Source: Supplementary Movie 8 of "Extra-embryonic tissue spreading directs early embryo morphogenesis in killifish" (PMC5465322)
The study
The authors film living killifish embryos during epiboly to study how the deep cell layer (DCL), sparse embryonic cells, spreads under the enveloping cell layer (EVL), a thin extra-embryonic surface epithelium of large polygonal cells. The DCL lies between the EVL and the yolk syncytial layer.

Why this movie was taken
It follows a small group of EVL cells and the DCL cells beneath them during a local event in the EVL. No treatment other than the label is mentioned for this movie. The embryo expresses lifeact-GFP, which labels F-actin in both layers. Single panel, animal pole view; each frame is a maximum projection of a confocal z-stack with an inverted look-up table, so darker means more signal. The large polygons are EVL cells and the smaller grey cells are DCL cells. Images were taken every 10 min; no clock is printed and the developmental time at the start is not given. Scale bar 30 µm.

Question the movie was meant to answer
What happens to the EVL cells and their borders over time, and do the shape and position of the underlying DCL cells change, and if so where and how?

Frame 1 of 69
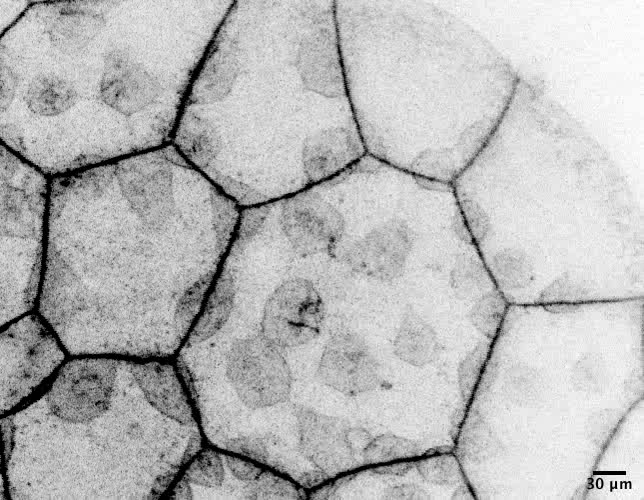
The enveloping layer (EVL) is an intact, very thin epithelium here, and sparse deep cells (DCL) lie in the space between it and the yolk syncytial layer. Lifeact-GFP reports F-actin in both. It is concentrated in the belts along EVL cell-cell borders, which run nearly straight between three-way vertices, as expected if junctional actomyosin holds the sheet under tension, though shape alone does not measure force. The central EVL cell is about 300 µm across, several times wider than any deep cell.

In teleost epiboly generally, the EVL spreads over the yolk while remaining sealed. In this embryo it also forms the roof of the space where deep cells move, so its borders could offer them adhesion or mechanical cues. The movie asks whether a local change in the EVL alters deep-cell shape or position.

At this starting point the deep cells are mostly separate, rounded to bluntly angular, with weak cortical actin. Many lie beside or across EVL borders, including a lens-shaped one that spans the junction between the two central polygons, while others sit beneath the middle of the large cell. One has a dense, branched actin patch over it, perhaps a protrusion, but the projection cannot assign it to a layer. No EVL border is visibly broken or collapsing yet.

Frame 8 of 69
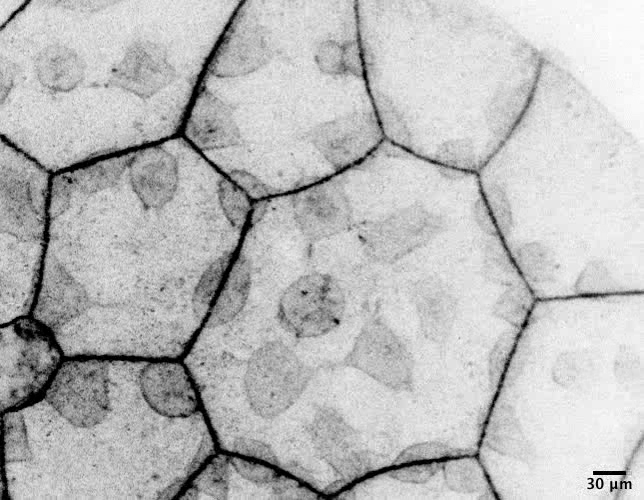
A small EVL cell at the edge of the group, next to the left-hand large polygon, contracts and rounds up. Its borders stay angular for most of the interval, then over roughly the last 20-30 min they bow outward into the neighbouring EVL cells, and F-actin thickens in a patch at one end. A wider view of the same embryo shows it losing about 18% of its area in the last 40 min, so rising cortical contractility is the likely cause, as in an attempted division or the start of extrusion; neither outcome is visible yet. The seal appears intact, with continuous junctional actin around it. The central EVL cell is about 5% wider, consistent with continued spreading, though a slight tilt of the embryo could contribute.

The first deep cell divides in the last 10 min: a round one against the border of the EVL cell above the central polygon becomes two smaller bodies with actin at their contact. Other deep cells change shape but mostly keep their places, with no coordinated shift toward the contracting EVL cell. The branched actin patch breaks into spots that stay within one deep cell's outline, making it more likely that cell's own cortical actin.

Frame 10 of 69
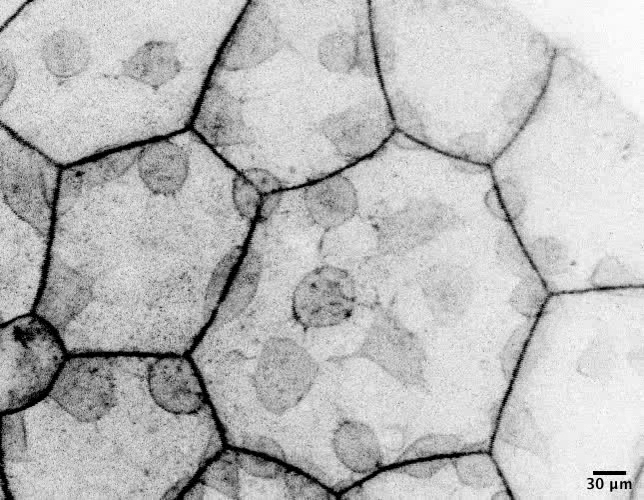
The small EVL cell begins to relax without having divided. Its borders are still bowed, but in the wider view of the same embryo its area rises by about 20% in these 20 min, back to where it was before it contracted, and the F-actin patch at its end draws off the border and condenses into dark clumps. A brief cortical contraction that releases fits better than extrusion, in which the cell should keep shrinking. Junctional actin around it is continuous, so the seal seems to hold.

Several deep cells round up individually, probably to enter mitosis. The one at the three-way vertex beside the central cell becomes a sharp circle centred on the vertex, and another just beneath the adjoining border goes from angular to round. A third, beneath the central cell, changes within 10 min from a faint angular shape to a compact oval with a strong rim, moving only about 10 µm toward the nearby border beyond drift and leaving thin tags that are probably retraction fibres. These cells are far from the small EVL cell and do not converge on it. A thin actin rim around a pale space near that third cell could be a bleb or a gap between protrusions.

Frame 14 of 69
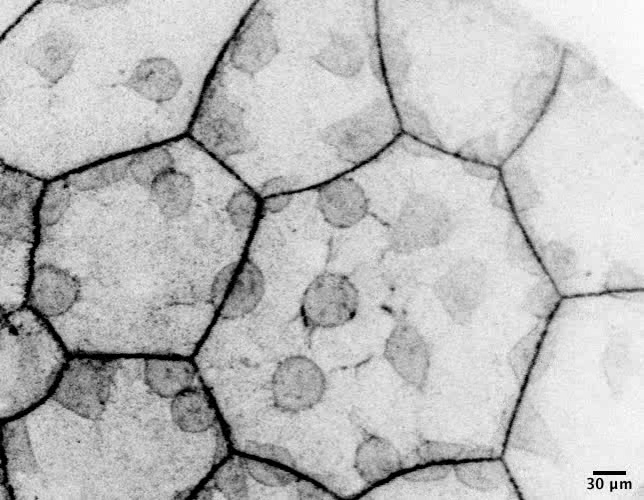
A second EVL cell begins to contract while at least three deep cells divide. In the last 10 min the border between the left-hand polygon and its upper neighbour shortens by roughly 13%, becoming thicker and serrated, while F-actin signal rises across the neighbour. The wider view of the same embryo shows that neighbour losing about 16% of its area in that step, so actomyosin contraction is the likely cause, although myosin is not labelled. The corner of the left-hand polygon is pulled about 17 µm toward it beyond drift, and the deep cell nestled in that corner goes with it; other deep cells show no collective shift. The small EVL cell has re-expanded past its starting size, undivided, with its actin reduced to a smaller cluster. The junctions stay continuous.

Under the upper border of the left-hand EVL polygon, a round deep cell develops an actin-rich notch and then separates into two smaller neighbours with actin at their contact, as expected of cytokinesis. A rounded deep cell beneath the next EVL cell also becomes a touching pair, and the one centred on the three-way vertex splits so that its halves lie on either side of it. Two others on EVL borders have rounded but not divided.

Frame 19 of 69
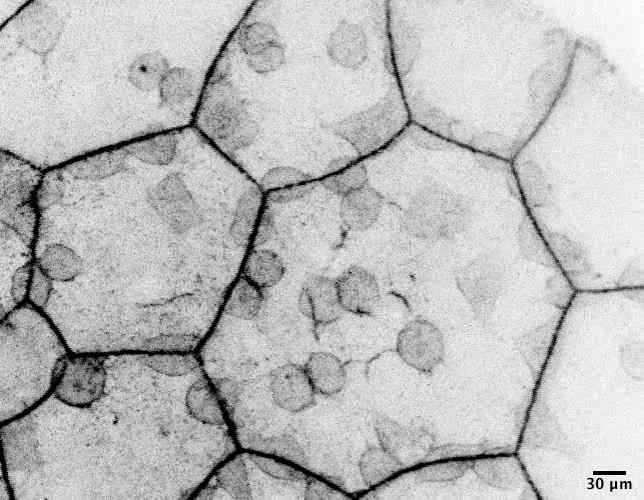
The upper neighbour's contraction peaks and then releases, while the deep cells pass through a burst of divisions. The border it shares with the left-hand polygon keeps shortening for about 20 min, to roughly a fifth below its length before the contraction. In the wider view of the same embryo this cell is then nearly 30% smaller. Over the next 30 min it recovers most of its area, its actin signal eases, and the border lengthens and smooths, so the contraction is transient and ends with the cell undivided. The companion movie's legend attributes such events to failed cytokinesis. The deep cell in the pulled corner moves with the border inward and back, as adhesion would produce. The small EVL cell stays whole and loses most of its actin clumps.

About eight rounded deep cells, including three beneath the middle of the central EVL cell or its upper border and others along EVL borders, become touching pairs within 50 min, most in the last 30. This clustering suggests partly synchronous cell cycles rather than a response to one EVL site. The spindle-shaped cell under the central polygon and the angular one beside the small EVL cell have now rounded too, probably for mitosis.

Daughters from earlier divisions respread: several flatten into half-moons against EVL borders, while one becomes angular. One new daughter straddles the left-hand border.

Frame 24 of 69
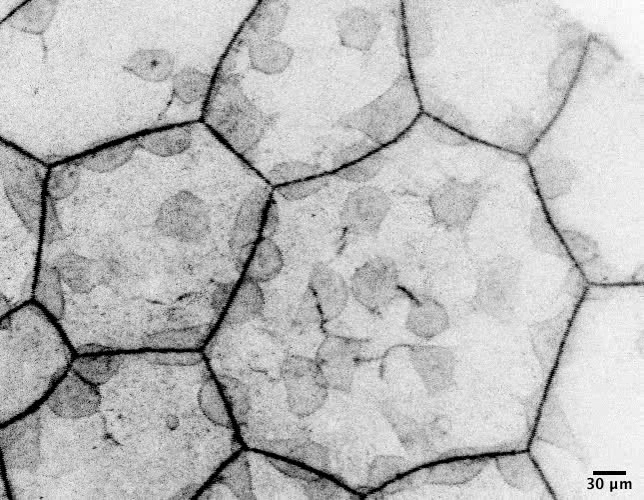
The two deep cells that I suspected had rounded for mitosis now divide, which supports that reading. Under the central EVL cell, the round cell gains an actin band across its middle and within about 10 min becomes two daughters. The actin-dense one beside the small EVL cell notches and cleaves over the same interval, leaving strong F-actin at the new contact.

Elsewhere the division burst gives way to respreading. Daughters lose their taut round outlines, some pairs move apart, and many become angular or lie flattened along EVL borders, including one of the new daughters and the pair beside the border between the two large polygons. Renewed protrusion and adhesion probably drive this. Several dark actin strands under the central cell persist as nearby cells reshape, but the projection cannot assign them to a layer.

The EVL stays sealed and undivided. The left-hand border straightens further and its serrations fade, consistent with relaxation after the transient contraction. Deep cells show no collective displacement beyond whole-field drift.

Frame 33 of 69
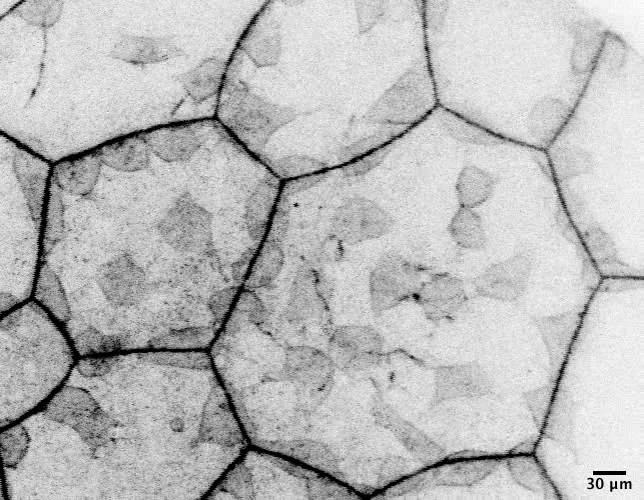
A late-dividing deep cell under the upper part of the central EVL cell completes mitosis while most other deep cells respread. It pulls in its spiky protrusions within about 10 min, leaving thin tags that are probably retraction fibres. It then stays round with a strong F-actin rim for roughly 40 min before cleaving within 10 min across an actin-rich band. Its daughters are now joined only at a narrow point, where a midbody could remain.

Elsewhere, deep cells become angular, fan- or spindle-shaped, as renewed protrusion and adhesion would produce, while others stay flattened along EVL borders. The thick actin strand beneath the central cell shortens and breaks into spots where two spreading deep cells now meet, suggesting, but not proving, that it belonged to their protrusions or contact.

The EVL junctions remain continuous, no border is lost, and the small EVL cell is still undivided. Deep cells reshape individually, without gathering toward one EVL site.

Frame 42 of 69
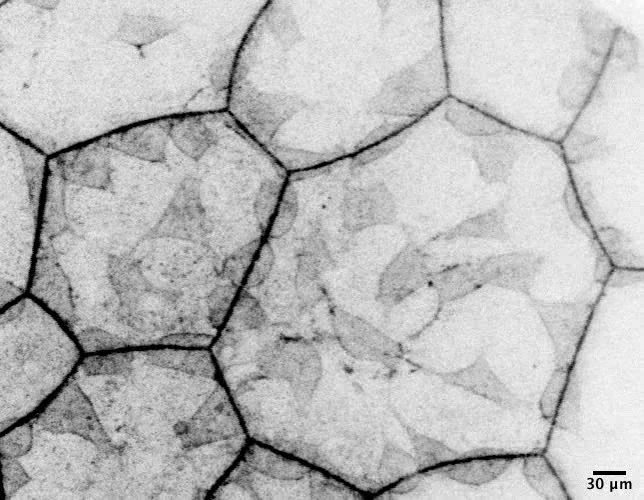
Deep cells move from post-mitotic respreading into a stretched, branched form, while the EVL stays sealed. Over about 90 min, the two deep cells beneath the left-hand EVL polygon change from compact diamonds to tapered cells with concave edges. Those along its upper border lose their half-moon outlines and extend pointed corners. Such concave edges suggest a contractile cortex pulled between adhesion points, although no force is measured.

The two late daughters lose their narrow contact within about 30 min, so any midbody bridge has probably been cut. One moves toward the upper EVL border and the other elongates. Neighbouring deep cells now meet through tips and thin actin arcs around rounded pale areas, which could be spaces between protrusions or actin-poor blebs.

The left-hand polygon and the central EVL cell both enlarge by about 5-6%, so the 9% lengthening of the polygon's upper border fits ordinary spreading; the border that contracted earlier barely changes, having already recovered. The small EVL cell remains undivided and its border with the polygon also lengthens, giving no sign of extrusion. Deep cells still do not gather at one EVL site.

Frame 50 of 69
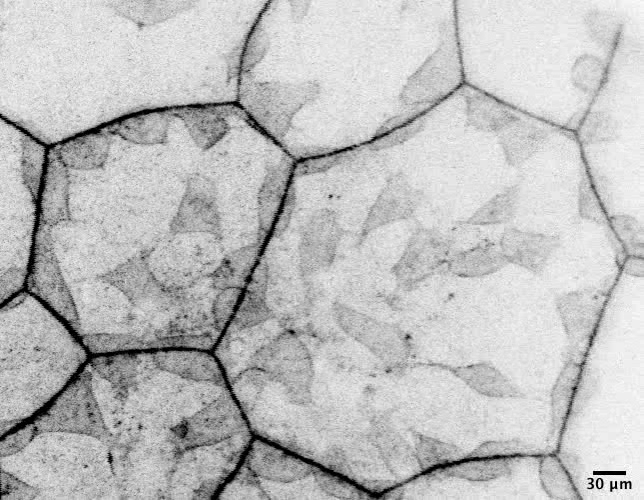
The EVL keeps spreading as a sealed sheet, while deep cells exchange long protrusions for compact forms and, in places, broader contact with EVL borders. Over about 80 min the central EVL cell widens by roughly 3%, but the border it shares with the left-hand polygon lengthens by about 8%. The lower three-way vertex of that border shifts outward by about 6 µm relative to the adjacent vertices, so the border may be yielding more than its neighbours. Tilt could contribute, and no junction breaks or disappears. The small EVL cell remains undivided, and its border with the left-hand polygon lengthens again, still arguing against extrusion.

Under the left-hand polygon, the upper deep cell pulls in its tail and becomes a compact wedge. Along the upper border, some deep cells regain smoother half-moons, so the pointed form was partly transient. Beneath the central cell, one deep cell shifts about 20 µm, beyond drift, to touch the upper border, perhaps through stronger adhesion there. A long profile separates into two bodies without prior rounding, so these were probably abutting cells rather than a dividing one. Fading of the actin arcs nearby suggests protrusion turnover.

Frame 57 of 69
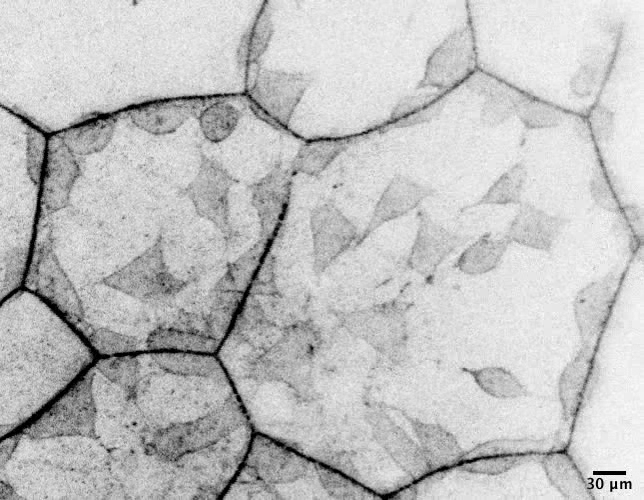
The left-hand polygon and the central EVL cell start losing the junction between them, most likely because they are fusing. About 20 min into the interval, the F-actin belt parts from its upper three-way vertex; until then it was no fainter, relative to neighbouring belts, than before. The break then widens downward, leaving a beaded free end with scattered actin spots beyond it, while the lower end stays attached. By now roughly 60 µm of the original border is missing or fragmented. The outer borders remain continuous and no hole opens, which favours fusion over tearing, although membrane is not labelled. Neither cell shrinks, so extrusion is unlikely. The freed vertex shifts outward by about 5 µm relative to its neighbouring vertices, as expected if the lost border had been pulling on it, and the lower vertex continues its slow outward shift.

The deep cell along the disappearing stretch loses its flattened edge and becomes angular, perhaps from losing adhesion or support. Deep cells along the intact borders mostly stay put. One under the upper border rounds up with a strong cortex in the last 20 min, possibly for mitosis.

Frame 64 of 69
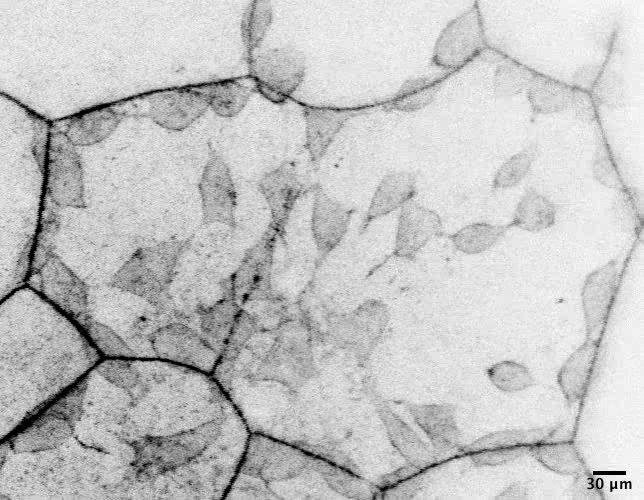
The EVL fusion advances: the remaining shared junction comes apart along its length, and the two cells increasingly occupy one continuous outline. The actin belt thins from its free upper end downward and breaks into beads and clumps, mostly in the last 40 min. After about 70 min, only roughly the lowest 70 µm is a recognisable thin, beaded line. The outer borders stay continuous, which still favours fusion over tearing.

Both ends appear to relax as the belt loses tension. The freed upper vertex flattens into a smooth curve about 11 µm farther out relative to its neighbours, while the lower vertex moves outward gradually by about 15 µm although still attached. Neighbouring junctions probably pull them.

The deep cell near the freed vertex keeps its contact with the upper border but stretches into a triangle pointing inward. Along the lower border, a deep-cell profile that lay on both sides vanishes from the outer side as it deepens into a half-moon under the fusing cell, so the moving border probably slid across a straddling cell. The one beside the vanishing belt stays there, angular and spotted with actin. The round cell I suspected of entering mitosis instead flattens into a half-moon against the upper border without dividing, so it was probably changing adhesion. No mass movement toward intact borders is visible.

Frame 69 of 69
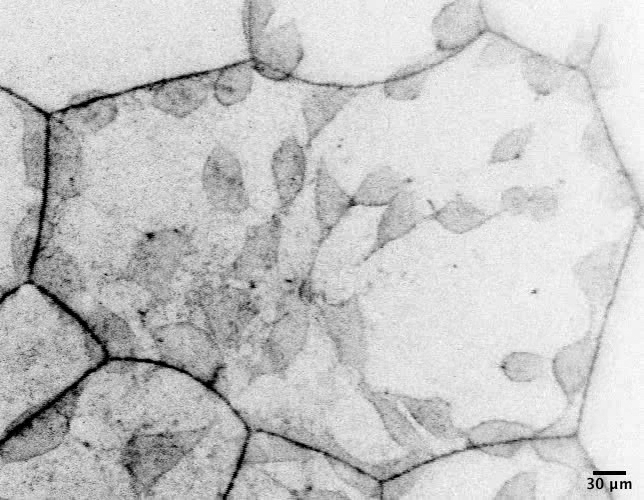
The two EVL cells have nearly completed their fusion. The last of the shared actin belt fragments within about 20-30 min, leaving only a short, thick spur at the lower border, perhaps a retracted junction remnant. The former lower vertex moves outward by roughly 8 µm and its border smooths into a curve, as expected once the inward pull is lost. The upper border also moves outward by several micrometres beyond drift. The perimeter stays continuous and no hole opens, further weakening the tearing explanation.

The triangular deep cell travels with the upper border while its inward tip lengthens, suggesting adhesive coupling. Below it, a deep cell at the former junction narrows into an actin-rimmed spindle. These cells now form a loose chain through their tips, so deep cells along the lost belt keep its line but no longer its flat edge; loss of the belt is the likely reason, though deep cells reshape elsewhere too. Nearby, deep cells build an actin-rich contact.

A deep cell farther inside rounds up and becomes a touching pair within about 40 min, consistent with division. The half-moon under the upper border rounds again without dividing, so mitotic entry remains possible.

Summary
The EVL is a sealed, tensed epithelium roofing the space where deep cells move, and its actin-rich borders are sites where deep cells often settle and flatten. Two EVL cells contract briefly and relax without dividing: a small one at the edge (about 30-110 min) and a large one above the left-hand polygon (about 120-190 min). The first deep cell divides at 70 min; most follow in a partly synchronous burst at about 110-210 min, with late divisions at 290 and about 670 min. Daughters then respread, becoming angular, branched or flattened along EVL borders (230-490 min). Meanwhile the two central EVL cells enlarge, by roughly half between the start and 490 min. At about 510 min, the actin belt between them parted from its upper vertex. It fragmented downward over about 2.5 h, leaving a short spur by 680 min. The outer perimeter stayed continuous and both former vertices moved outward into smooth curves, so the two cells most likely fused and released junctional tension. Deep cells beside the lost belt became angular or elongated and linked through their tips.

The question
The movie answers this partly. Two neighbouring EVL cells lose their shared border and come to occupy one outline, while the outer borders persist and relax (intact in frame 50, lost by frame 69). Fusion is the best reading, but no membrane or cytoplasmic marker proves it. It is not extrusion, in which a cell's perimeter collapses; here both cells keep enlarging. Deep cells beside the event do change: those along the vanishing border lose their flattened edges, one stretches inward while travelling with the upper border, and others form a loose chain (frames 57-69). The response is mixed, because the lower border seems to slide across a straddling deep cell as it bows outward. Most others along intact borders keep their places, and nothing clears from the former junction. Causation is less certain, because deep cells also reshaped before fusion (frames 24-50) and only one event is shown.

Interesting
Two EVL cells contract and recover (frames 4-20). A wider movie of this embryo shows the small cell losing about 18% of its area and the large one nearly 30%, with actin rising; its legend attributes such events to failed cytokinesis. A deep cell in the pulled corner moved with the border by about 30 µm and back. I am confident of the contractions, less of failed cytokinesis, since nuclei are unmarked. In zebrafish EVL lacking Rab25, failed cytokinesis leaves large multinucleate cells [PMC8034978]. Histone and myosin reporters would test it here.

Deep cells divided in a cluster (frames 8-24), well before fusion. This could reflect residual cell-cycle synchrony, and the rounding temporarily changed contact with EVL borders. I am confident about the clustering, less about its cause. Histone and cell-cycle reporters across the whole embryo would test it.

The belt came apart from one end, without first dimming relative to neighbouring belts. The lower vertex was already shifting outward before the break (frames 42-50), while the upper one moved mainly after it. Fusion may begin near a vertex in a border that is already yielding. I am fairly sure of the order but unsure of the mechanism. Membrane, cadherin and myosin markers, cytoplasmic dye transfer, and laser cuts of single borders would separate membrane fusion from loss of actin.

